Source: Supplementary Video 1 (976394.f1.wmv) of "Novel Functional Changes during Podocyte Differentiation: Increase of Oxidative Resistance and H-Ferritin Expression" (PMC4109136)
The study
The authors use a conditionally immortalised human podocyte line (kidney glomerular epithelial cells) carrying the temperature-sensitive tsA58 T antigen. Cells are propagated at 33°C (permissive); moving them to 37°C (nonpermissive) silences the T antigen and is used to induce differentiation. The authors study cell form, chromatin and response to oxidants.

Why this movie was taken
To follow living cells in culture after the shift to 37°C. Single-panel, label-free transmitted-light (phase contrast) view from an inverted microscope inside a CO2 incubator; no fluorescent marker and no oxidant treatment is mentioned. The recording is described as running from day 0 to day 14, played at 30 exposures per second. The methods say one frame per minute, a figure legend one per 10 minutes; the interval in this file is unsure. The first frame is stamped 2011.08.31, 12:02:59, 'HuPodo Diff (000001)'; the last frame shown has no stamp, so its exact time is unknown. No scale bar.

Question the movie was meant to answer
What happens to the number, shape, division and movement of podocytes over time at 37°C?

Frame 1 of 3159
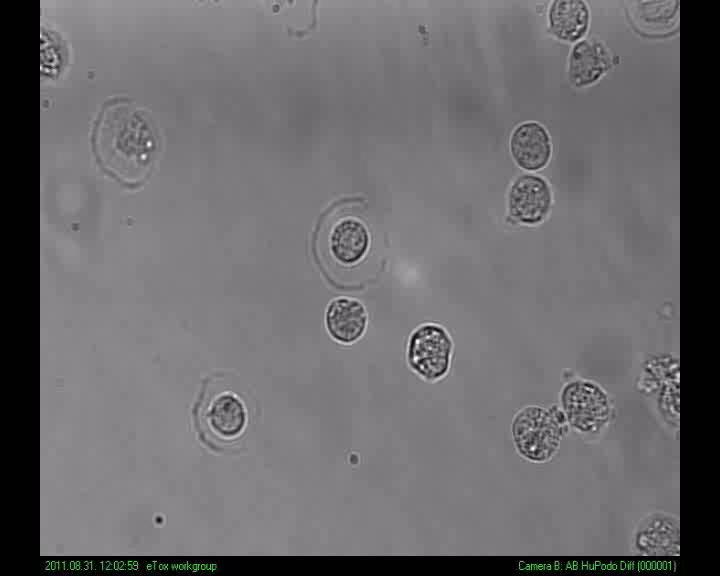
These are human podocytes, the epithelial cells that in the kidney wrap glomerular capillaries with actin-based foot processes and help hold back protein from the urine. In culture they lack that capillary, so shape depends on integrin adhesion to the dish and on the actin cytoskeleton. In this line, active tsA58 T antigen at 33°C keeps cells cycling by binding p53 and Rb family proteins; at 37°C it misfolds and is lost, freeing those brakes. The movie asks how quickly division then stops, and whether the cells enlarge, change shape and keep moving. Residual T antigen could allow some divisions first.

At the start, the population is sparse and barely attached, as expected soon after detachment and replating. Most cells are still rounded, compact and phase-refractile, about fifteen in all, including those cut by the field edge. A few have begun to spread: a thin, flat lamella surrounds a still-domed cell body, probably driven by actin polymerisation at its rim, and one cell has flattened further, so attachment is not synchronous. Several cells touch in pairs, which could be recent daughters or incompletely separated neighbours; one frame cannot decide. Coarsely granular cells with small surface protrusions may be stressed or simply not yet spread. No foot-process-like extensions are visible.

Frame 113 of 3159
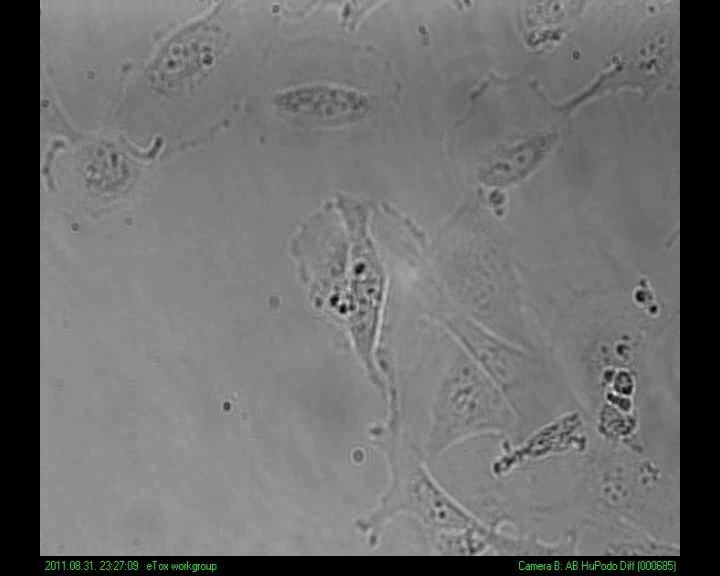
Over 11.4 hours, the podocytes go from attaching to migrating. Spreading is fast: within two hours nearly every cell has flattened into a thin disc with a ruffled rim, and by 15:39 the last clearly rounded one in the open field has followed. Integrin adhesions and branched actin probably drive this. The coarsely granular touching pair also spreads and then separates, so its roundness at the start did not mean it was dying.

The cells then break symmetry more slowly. One carries a broad lamella ahead of a spindle-shaped body lying across its path and advances steadily, as fan-shaped migrating cells do, probably with actin polymerising in front and myosin contracting behind. By 23:27 others are angular, with concave edges and long trailing processes, suggesting contractile tension between adhesions. These are not foot processes.

I see no clear division; a rounded cell at 21:39 could be mitotic or loosely attached. This early shape change mostly reflects replating, not yet differentiation.

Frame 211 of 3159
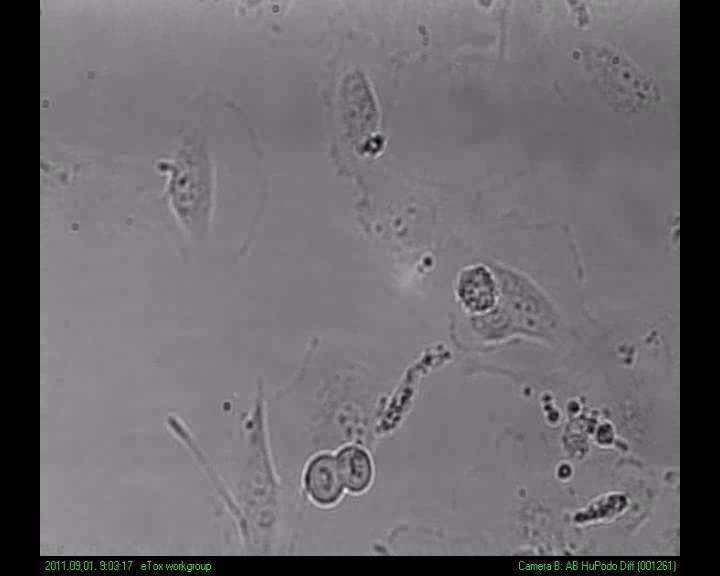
The podocytes are still cycling about 20 to 21 hours into the recording, and more than one divides. Near the centre a flat cell rounds up: at 7:51 it is a sphere with a metaphase plate, and by 8:27 it has two separated chromosome bars and a furrow. At 9:03 a single coarsely granular round body lies there against a flat cell, probably a late-spreading daughter. Lower down, a lens-shaped cell tethered by long fibres at 8:27 becomes a smooth doublet with a dark bar in each half by 9:03, which fits telophase with an actomyosin ring closing the furrow. Rb and p53 mainly block earlier cell-cycle steps, so these cells may already have been committed, or kept some T antigen.

The other cells keep migrating and remodelling. The overlapping pair moves off together and then separates, its leading cell carrying dark vesicles behind the nucleus. The stellate cell holds its long arms for hours, then narrows to a refractile taper by 7:15. A small sphere lies there at 7:51 between arms that are still stretched out, so it probably rounded for mitosis and left the arms as retraction fibres, not lasting differentiation.

A granular cluster, meanwhile, loosens into separate round bodies, suggesting apoptosis. A grainy elongated body mostly pivots, perhaps dragged by neighbours; without a viability marker, death is a guess for both.

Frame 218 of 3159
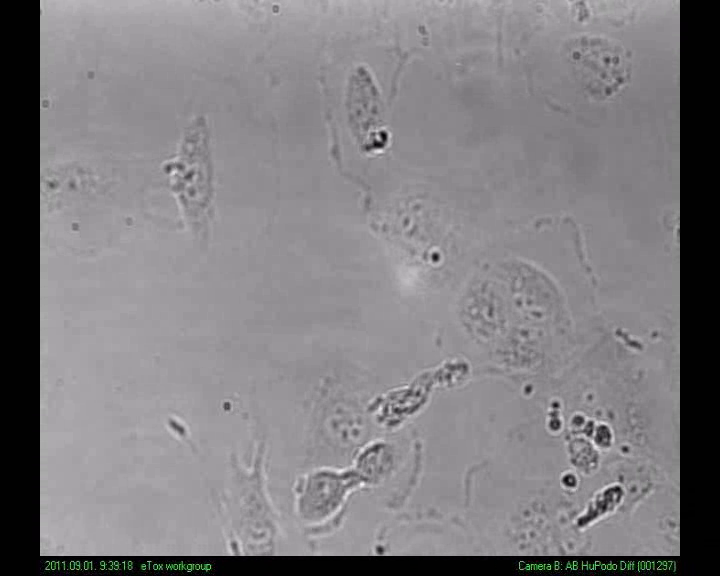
Both podocyte divisions are finishing. In the lower one, the two halves have moved apart within 36 minutes and are joined only by a narrow bridge. The dark bars are no longer distinct, as expected if chromatin decondenses and nuclei re-form. Both daughters have lost much of their bright rounded edge, and the larger has thin ruffles, so re-adhesion starts before abscission.

Near the centre, the coarsely granular round body also loses its refractility, leaving a mound in which three nuclei can be made out. A cell at this spot was in metaphase and then furrowing about an hour earlier, so the granular body is most likely its second daughter spreading later than the first, with a neighbour underneath. Uptake by the cell below is therefore unlikely. Sisters evidently need not re-spread together, perhaps because one lands on a cell and not on the dish. Two divisions this close in time confirm cycling roughly 20 to 21 hours in, though they still give no population rate.

Elsewhere, a long tail retracts or thins, leaving a small remnant, probably where adhesion outlasted pulling. The leftmost spindle cell loses its visible lamella. The presumed apoptotic bodies persist, still without proof of death.

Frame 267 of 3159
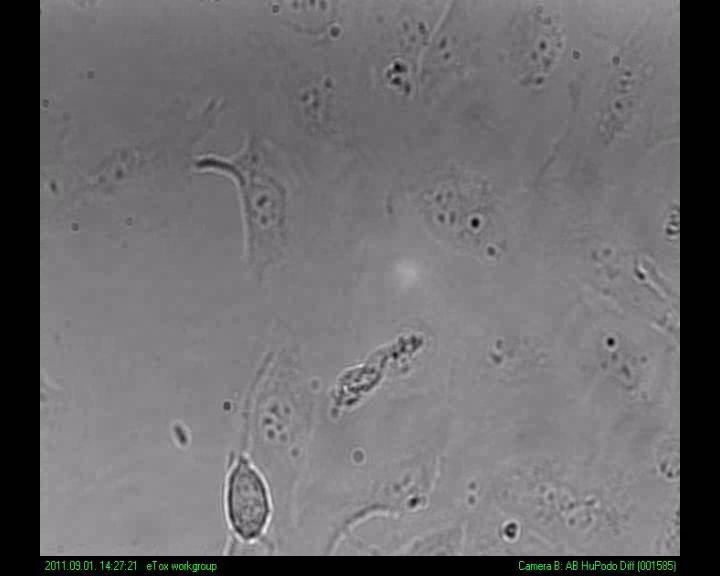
The podocytes are spreading apart into flat, thin cells, while one probably prepares to divide. The overlapping mound near the dead-looking cluster resolves by 10:51 into three cells with their own nuclei, which flatten and separate. Two of these are most likely the daughters of the cell that furrowed there at 8:27, and the third a neighbour, so the mound reflects cytokinesis followed by daughters crawling apart. The daughters of the lower division are no longer rounded by 10:51 either, but cannot be tracked individually among their neighbours.

The spindle cell near the left edge develops a taut concave margin and a thick ridge by 10:51. It keeps both for more than three hours, probably because contractile actin cables pull between fixed adhesions.

Near the bottom, a long thin cell shortens from 13:15 and by 14:27 is a refractile lens tethered at both ends. Mitotic rounding is likely, with retraction fibres left behind, but no chromosomes are resolved and simple retraction is possible.

The presumed apoptotic cluster shifts toward the field edge and is gone by 13:15, so its fate stays unknown.

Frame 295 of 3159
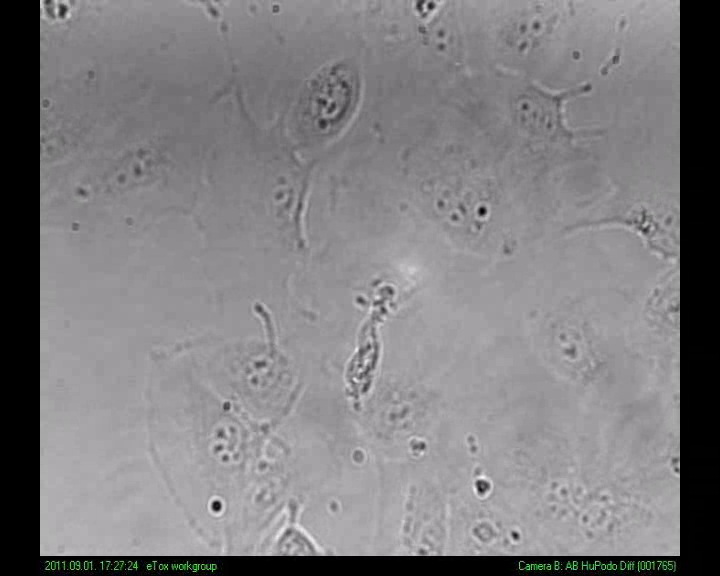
The podocyte that was rounding near the bottom does divide, about 27 hours in, which confirms mitotic rounding over simple retraction. It is a near-perfect sphere at 15:03 and two equal round daughters at 15:39. By 16:15 the daughters are still bright but one is less refractile, and by 16:51 both have lost their rounded form. Loosened adhesions and cortical actomyosin probably drive the rounding, and re-formed adhesions the flattening. With the divisions six to seven hours earlier, this shows cycling persists, though so few events give no rate. The daughters then blend with neighbours, so I cannot assign both.

The adjacent flat cell meanwhile extends a broad, thin lamella into open space. The spindle cell with the taut concave margin moves down toward it, and its ridge shrinks to a short tail, so that tension-bearing edge was reversible and became its rear.

A compact, granular cell enters from above; this may be migration or early rounding. The grainy elongated body only turns and sheds or loosens small beads, further suggesting it is dead.

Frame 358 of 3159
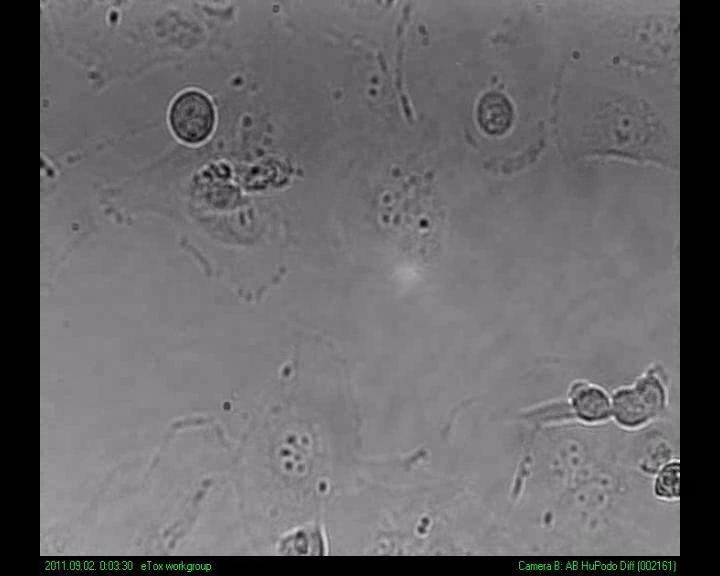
The podocytes are now dividing repeatedly, 29 to 36 hours in, so 37°C has not yet arrested the cycle. The compact granular cell noted earlier was rounding for mitosis: it is refractile by 18:39, and at 19:15 has two separated chromosome bars and a shallow furrow, as in late anaphase. A small tapered neighbour is a sphere with a metaphase plate by 20:27, and two re-spreading bodies, probably its daughters, lie there by 21:39. Toward the right, a tethered teardrop-shaped cell becomes a doublet between 22:51 and 0:03. Two further doublets appear near the field edges, their parents unseen. The bright sphere at 0:03 is probably another mitosis. Lingering T antigen could explain this, perhaps with partial synchrony from replating.

Division is not universal: a very flat cell, recognisable by its dark inclusion, barely moves. The grainy body swings round and ends beside the flattening presumed daughters, probably pulled by them; engulfment is not shown.

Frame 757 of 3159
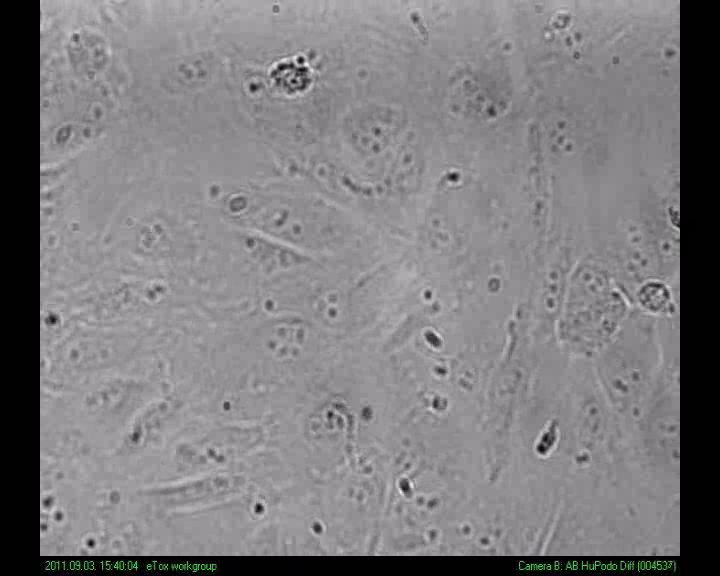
The podocytes keep dividing for three days, and fill the gaps to form an almost continuous sheet of thin, overlapping cells by 75.6 hours. At least a dozen divisions occur in this interval, scattered through it: the bright sphere of 0:03 is a doublet by 0:39, spheres with a metaphase plate are followed by doublets at about 47, 48, 58 and 61 hours, and further doublets appear at 51, 64 and 68 hours. A large rounded cell at 73 hours is the last probable case, and none is visible at 75.6 hours. This fits slow loss of T antigen activity, with contact inhibition adding to it as the sheet closes. In other tsA58 cells, the nonpermissive condition lowers T antigen and raises p53 activity, reducing proliferation without abolishing it (PMC3030598). More than twenty flat nuclei with dark nucleoli are now visible; division contributes, though immigration may too.

Death runs alongside. The flat cell with the dark inclusion contracts from 5:27 on 2 September and throws out blebs at 9:39. It becomes a granular sphere, then a shrunken, beaded body from 13:51, which suggests apoptosis. Another granular sphere stays round for about seven hours without plate or furrow, so rounding alone does not mean mitosis. The grainy elongated body is last seen at 15:03. Small dark fragments now litter the sheet. No foot-process-like architecture is visible.

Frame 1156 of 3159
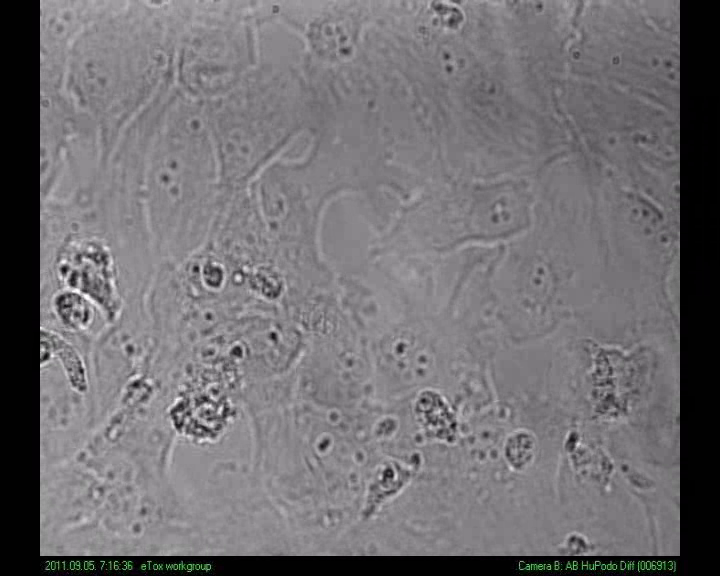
The podocyte sheet is still alive and remodelling at 115 hours, but cell death and vacuolation have overtaken division, of which I see no clear case. One cell has broken into a chain of refractile beads by 20:27 on 3 September, and small fragments remain by 0:39, a pattern typical of apoptotic blebbing. The granular body near the top, probably a corpse, rides on the sheet until about 8:00 on 4 September. It then breaks up against a flat cell with clustered nucleoli, leaving granules over it by 9:39.

What is probably that same flat cell next fills with dark granules, draws into a taut triangle at 18:03, is a refractile star at 21:03 and settles into a round, vacuolated mass by 22:15. Uptake of the corpse would explain the granules; epithelial cells can act as non-professional phagocytes (PMC5712531). Autophagy, crowding or p53-driven stress could look alike. Vacuolated cells are not all of this origin: one contracts at the right edge from 18:03 on 3 September, before the others accumulate.

The blocky refractile cell of 18:03 flattens by 20:27 into what looks like one granular body, not two daughters, so stress rounding is likelier than mitosis.

The flat cells meanwhile show sinuous, ruffled edges around smooth areas that may be gaps or very thin lamellae. No foot-process-like interdigitation is visible.

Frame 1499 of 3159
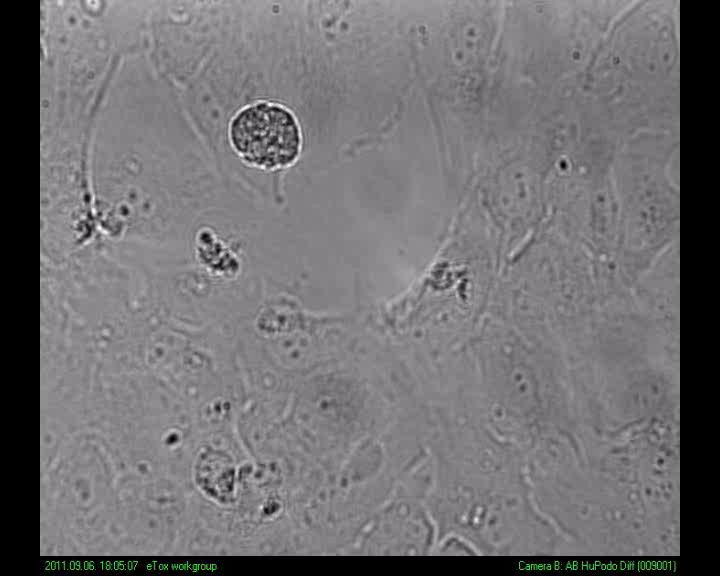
The podocyte sheet survives to about 150 hours, but most of its granular, vacuolated bodies vanish at once. Between 15:03 and 15:39 on 5 September the area occupied by dense, refractile material falls by nearly two-thirds, by far the sharpest drop of the recording, while the flat sheet persists. Uptake or gradual spreading would not be so synchronous. Loosely attached or dying cells were more likely washed off, perhaps at a medium change. A vacuolated cell and several clumps are seen again soon after, so the process producing them continues; mainly shrunken clumps lie on the flat cells by the end.

A large refractile body enters at the top at 5:27 on 6 September and can be followed to 18:05. It alternates several times between two or three lobes and a nearly round outline, and its lobes never separate or flatten. That is too long and too reversible for normal cytokinesis, as the early daughters flattened within about an hour. Unstable cortical contraction in a poorly attached cell, or cytokinesis that failed, would fit; immortalised human podocytes can become polyploid (PMC3861313). No metaphase plate is seen.

The flat cells keep remodelling: a long tapered cell appears and is later lost, and a smooth area gains a curved, taut-looking border, probably a very thin lamella or gap. No foot-process-like interdigitation is visible.

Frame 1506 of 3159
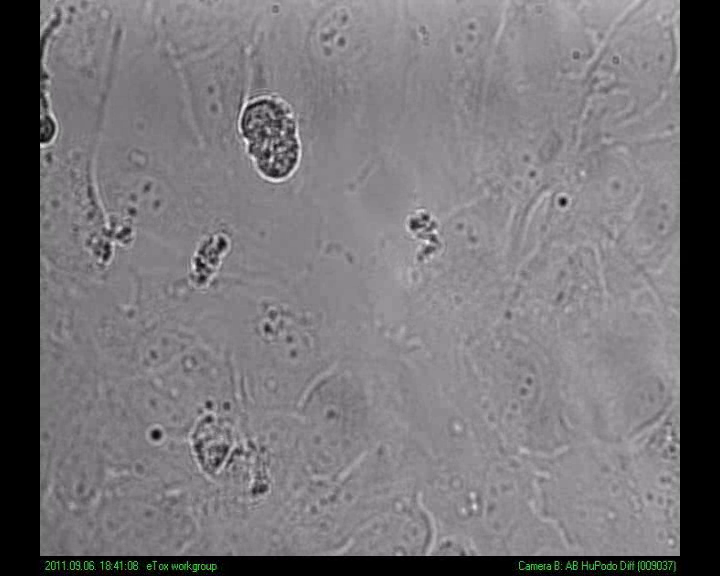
The large round podocyte is changing shape again: over 36 minutes it becomes a bilobed oval with shallow notches on both flanks. It has swung between lobed and round outlines for half a day, so this is more likely another turn of that cycle than a new cytokinesis. Its contents remain coarsely granular, no separated chromosome bars are resolved, and the notches are not clearly opposite each other. Uneven cortical actomyosin contraction or blebbing in a stressed cell fits best, with failed cytokinesis still possible; two flattening daughters would be needed to argue for division. A thin strand now rises from its upper end, perhaps a retraction fibre or a neighbour's edge.

The flat cells beneath remain motile. The curved, taut-looking border of the smooth area has disappeared within the interval, so that edge was temporary, probably because its adhesions released or a lamella spread. The granular clump beside it shifts, and another clump turns, probably carried by the living sheet. A refractile body with a beaded tail now appears at the left edge.

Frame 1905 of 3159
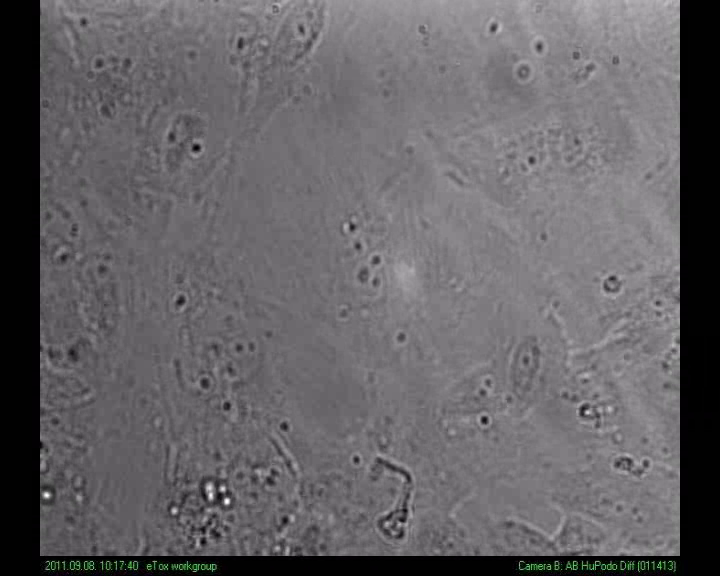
The podocytes are settling into a quieter, very flat sheet, with cells continuing to round up or die on top of it. One broad cell, recognisable by its cluster of dark nucleoli, stays near the centre from 7:53 on 7 September and shifts only slowly. Fine straight streaks around it are probably stress fibres, which would fit strong adhesion and enlargement after T antigen loss.

The bilobed body partly flattens at about 21:40 on 6 September, rounds up again as a smaller sphere by 1:51, and stays round for more than a day. A second, smoother body at the upper edge looks like post-mitotic daughters at 21:05 on 7 September, but its two lobes become one sphere by 22:50, which then carries a small pale bleb for about an hour. Neither gives two flattening daughters. At about 4:50 on 8 September both lose their roundness: the smoother one becomes a lens and then a flat granular cell, so it was alive, and the other leaves a vesicle-rich patch. Long, reversible rounding without division is therefore real here; furrow regression or unstable cortical tension could explain the lobes.

Older shrunken clumps have mostly gone, while a hooked remnant and beaded debris suggest continuing death. Foot-process-like interdigitation is still absent.

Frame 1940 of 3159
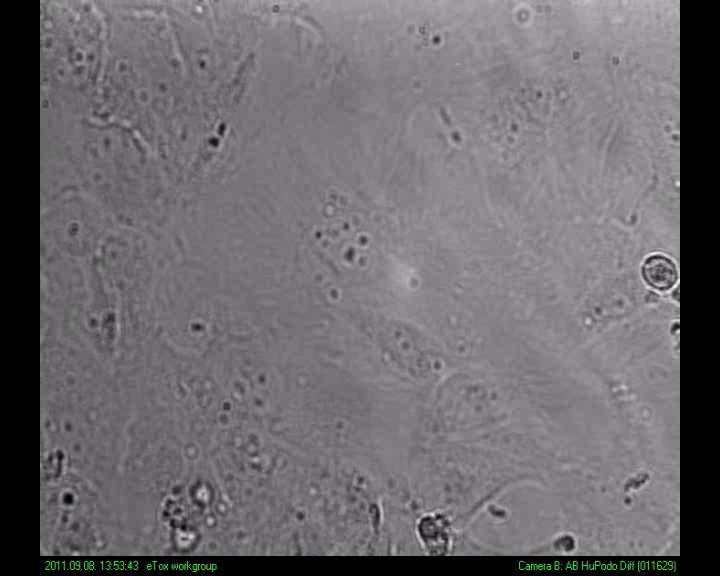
At about 194 hours, the podocyte sheet holds together while individual cells keep moving and rounding, so "quieter" fits the broad central cell better than its neighbours. That cell creeps slowly, and its cluster of nucleoli rearranges, perhaps as the nucleus turns, though some spots may be vesicles.

Around it, changes take under an hour. A thin tapered cell crosses a flat neighbour at 10:53 and is gone by 11:29, and Y-shaped taut ridges at the lower margin are gone by 12:05, as expected if adhesions release under actomyosin tension.

A refractile oval appears at the right edge between 12:05 and 12:41, becomes nearly spherical and is still round at 13:53. Its granular contents show no plate or furrow, so mitosis, stress rounding or drifting in are all possible. The hooked remnant loses its shape by 12:05; a nearby triangular body probably contracts into a dark granular clump by 12:41, suggesting, without proving, a dying cell.

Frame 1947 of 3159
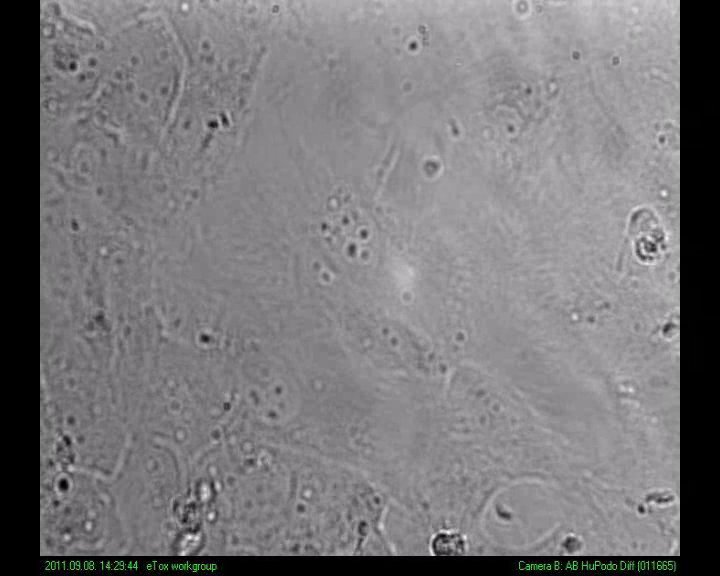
The refractile podocyte at the right margin has lost its spherical form within 36 minutes and is now an unequal pair: a compact, coarsely granular lobe below a paler, flatter one. Cytokinesis is possible, but no furrow, chromosome bars or matched daughters are resolved. Apoptotic blebbing, or a rounded cell re-adhering on one side while its granular contents stay bunched, fits the asymmetry at least as well. Whether both lobes flatten would help decide.

The sheet beneath is reshaping just as fast. At the lower margin, an open arched edge becomes a nearly circular rim around a smooth area, probably a lamella or a gap drawn round by contractile actin. The cell above it exchanges its rounded upper border for an angular corner and a straight flank, and new taut ridges appear at the upper left and lower left. The broad cell with clustered nucleoli barely changes, so active edges coexist with a strongly adherent, slow-moving cell.

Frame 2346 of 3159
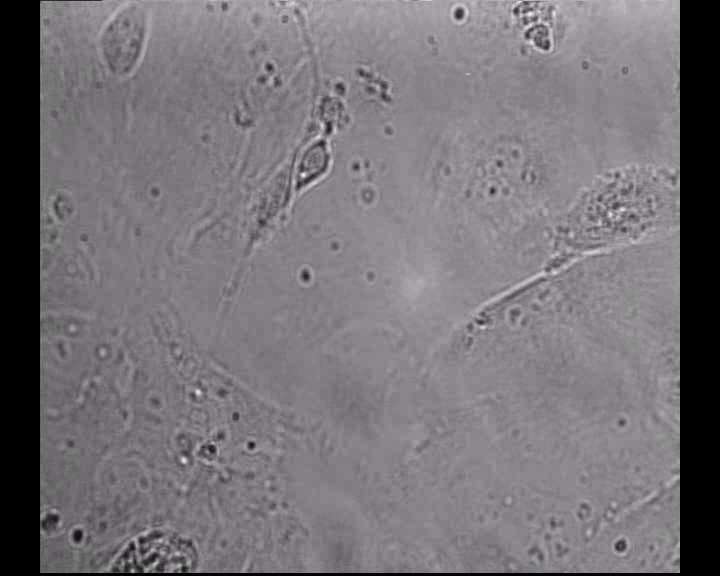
The podocyte sheet remains very flat, but spindle-shaped and strongly granular cells now stand out on it. No division is resolvable, in keeping with T antigen loss, though brief mitoses could be missed.

The unequal pair at the right never becomes matched daughters: it shrinks to one compact dark body, then breaks up over a flat cell after 21:09, leaving granules there, which suggests a dying cell and perhaps uptake of its remains. A long cell draws in its tail around 0:00 on 9 September, is a granular oval by 1:15 and a sphere from 4:15 to 14:27, with no plate or furrow. A larger granular oval comes in from above at about 7:50. Both it and the sphere vanish between 14:27 and 15:03, as blurred bodies float past, so loose attachment and detachment in moving medium is likelier than spreading. A smaller granular body then persists for hours.

A long thin strand with swollen ends comes before a refractile spindle cell with drawn-out processes, perhaps the same cell, along a flat granular neighbour. To the right, a large granular cell appears late, beside a straight, taut process. The process is probably a tail or actin-rich edge under myosin tension, and the granules probably vesicles or autophagic vacuoles. Neither long process shows foot-process-like interdigitation. Broad smooth areas suggest very thin, enlarged cells, though uncovered gaps are possible.

